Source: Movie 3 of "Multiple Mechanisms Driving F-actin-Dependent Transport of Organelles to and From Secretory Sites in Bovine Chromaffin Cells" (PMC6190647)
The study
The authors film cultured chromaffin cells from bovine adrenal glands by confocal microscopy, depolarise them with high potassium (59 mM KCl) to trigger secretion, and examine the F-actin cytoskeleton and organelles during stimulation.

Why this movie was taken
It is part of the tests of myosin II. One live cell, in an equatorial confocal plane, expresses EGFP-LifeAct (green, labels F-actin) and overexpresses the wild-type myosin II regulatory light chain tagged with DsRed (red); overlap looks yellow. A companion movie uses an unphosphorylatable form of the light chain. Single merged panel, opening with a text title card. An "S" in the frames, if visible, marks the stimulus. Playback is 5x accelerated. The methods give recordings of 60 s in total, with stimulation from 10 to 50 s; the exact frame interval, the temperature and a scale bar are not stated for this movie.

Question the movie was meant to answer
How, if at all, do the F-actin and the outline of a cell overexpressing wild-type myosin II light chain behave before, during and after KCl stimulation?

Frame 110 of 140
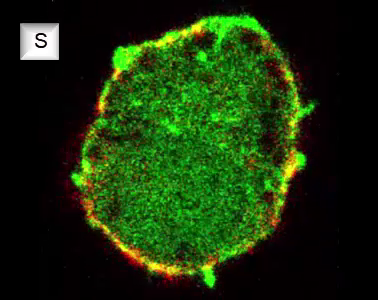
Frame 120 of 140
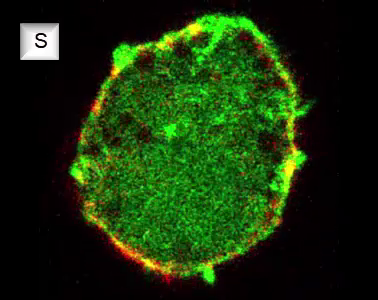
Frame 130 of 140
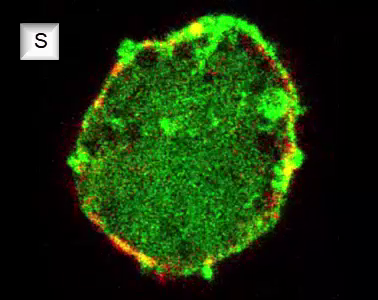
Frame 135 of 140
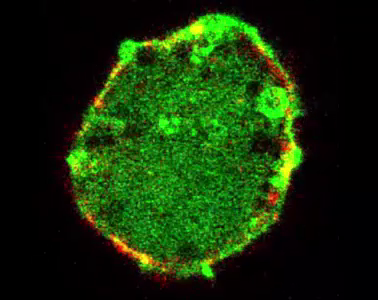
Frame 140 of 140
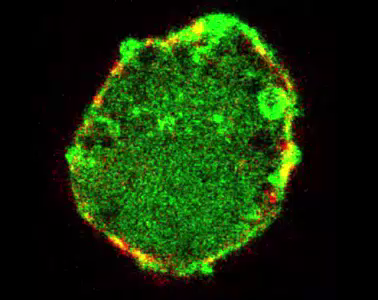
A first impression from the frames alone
An F-actin shell of fixed size assembles around a pre-existing LifeAct-poor spot late in the stimulus and survives its end. Frames show: a faint LifeAct patch or ring by about frame 120 brightens from the cortex-facing side, keeps a diameter near an eighth of the cell's width, closes around a dimmer centre and is still round at frame 140, after the "S" goes out. Established: strong stimulation can drive bulk membrane retrieval, and actin can coat large fused granules or endocytic compartments. Inference: the fixed diameter suggests actin coats an object already present and does not spread from a nucleation point. It begins over 20 s into the stimulus, much later than the spikes, so it may belong to membrane retrieval and not to the first secretory response. The background does not predict it.

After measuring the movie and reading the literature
Actin ring forms under the stimulated cell's edge
Late in a potassium stimulus, one round actin-rich shell builds up just under the edge of one adrenal cell and is still there when the movie ends, but the paper already reports such rings and shows this one, unmarked, in a supplementary panel.

What cannot be tested comes first. Whether this is a membrane compartment, and whether KCl causes it, needs a z-stack, a membrane or fluid tracer, and unstimulated cells. None is available in these files.

The structure itself is real: one ring, in one cell. Under the root of the right-flank spike, LifeAct signal rises two- to threefold while reference cytoplasm falls slightly. The rise runs from about frame 114 to 128, half complete at 121, some 28 s after the "S" appears if frames are about a second apart (interval inferred). The outer half-maximum radius stays at 15-16.5 px, a diameter near an eighth of the cell. The cortex-facing and lower walls brighten before the others, although an early bright spot lies on the inner side. It is still present eight frames after the marker goes out.

Some measurements pull the other way. At a fixed threshold the area and height grow and the width narrows slightly, within a window that partly sets those limits. The centre brightens along with the wall, and many pixels saturate. The spot was dark beforehand, but no more so than many places at that depth; this test is weak, since even the finished ring is only modestly unusual by it.

So the interpretation is partly supported. The best help is Movie 6, where a dark hole appears and widens before a bright rim builds around it, tightens, and collapses. Cavity before coat is thus seen in one of two clear rings, and that second movie was chosen by the authors to show a ring. Movie 5 has one equivocal loop, and Movie 4 has a green-rimmed loop already present before the stimulus, which warns against assuming dependence on KCl. An actin-coated compartment is my first choice at 0.45; a fold or bleb base entering the plane is next at 0.25.

The source paper already has the phenomenon. It mentions "the appearance of rings" and plots one in Additional Figure 2. Additional Figure 1A is this same cell, and its 55 s panel shows this ring unmarked. Actin-coated vacuoles are also known in pancreatic acinar cells (PMC6023832). A remembered report of actomyosin rings around bulk endosomes was not found.

What is left is that this ring starts late and had not collapsed when filming stopped. Because the Movie 6 ring took about 25 frames to collapse and this one was followed for about 20 after half-rise, the difference may only be a short recording. A true observation, of a class already reported.

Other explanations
1. Fold, ruffle or bleb base entering the single optical plane: about 0.25. For: it touches the spike root, the cortex shifts inward about 4 px (frames 120-140), the centroid moves about 4 px, threshold area grows, and the centre brightens with the wall. Against: steady half-maximum radius, patchy wall filling, and the reference patch changes little; not decisive without z. 2. F-actin cage round a cavity without a membrane, close to the authors' framing of cavities formed by cortical retraction: about 0.2. For: cavities are common round this cell. Against: nothing measured here separates it from a membrane compartment. 3. Actin patch spreading with no object inside: about 0.08. For: threshold area grew. Against: steady half-maximum radius. 4. Display or compression artefact: about 0.02; local, sustained over more than 20 distinct frames and visible in the published panel. Separate question, not excluded: the ring may be unrelated to KCl (one event; a loop precedes S in Movie 4).

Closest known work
Nearest, opened: PMC6190647 (the source). Same cells, probe and stimulus, and it reports peripheral F-actin rings. What is left: this 1 ring begins later (half-rise about 28 s into S) and is still present 8 frames after S, whereas the 1 plotted ring collapses by 50 s. PMC6023832 (opened at passages): LifeAct coats, some incomplete, on about 28% of 89 endocytic vacuoles in pancreatic acinar cells after 30 min CCK; same idea of actin-coated large compartments, but different cell, stimulus and time scale. PMC10761761 (opened at passages): review; compound fusion may make large omega-profiles in chromaffin cells and F-actin with dynamin drives budding; no large actin shell in the passages read. Abstract only: PMC3358275, actin- and dynamin-dependent bulk endocytosis maturing after the stimulus at the neuromuscular junction; PMC3388092, F-actin coats on fusing acinar granules. From memory only: a report by Gormal and colleagues (about 2015) of acto-myosin II rings around bulk endosomes in neurosecretory cells; not returned by search, so an unchecked lead that, if right, covers this finding more closely.

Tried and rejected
Gain, bleaching and repeated frames as the cause: rejected. Distinctive pre-existing hole: not supported; the test has low power. Ring detector across movies: its top hits included a static gap between struts in Movie 3 and apparently the S badge in Movie 1 (inferred from its position), so not used as a count. Fixed size by threshold: window-limited and partly contrary; the claim now rests on half-maximum radius only. Myosin-poor ring: left open (crosstalk). Non-constricting ring as a distinct kind: withdrawn, the movie is too short. Size in micrometres: left out because scale bars conflict with the text. No tool calls remained for further tests.

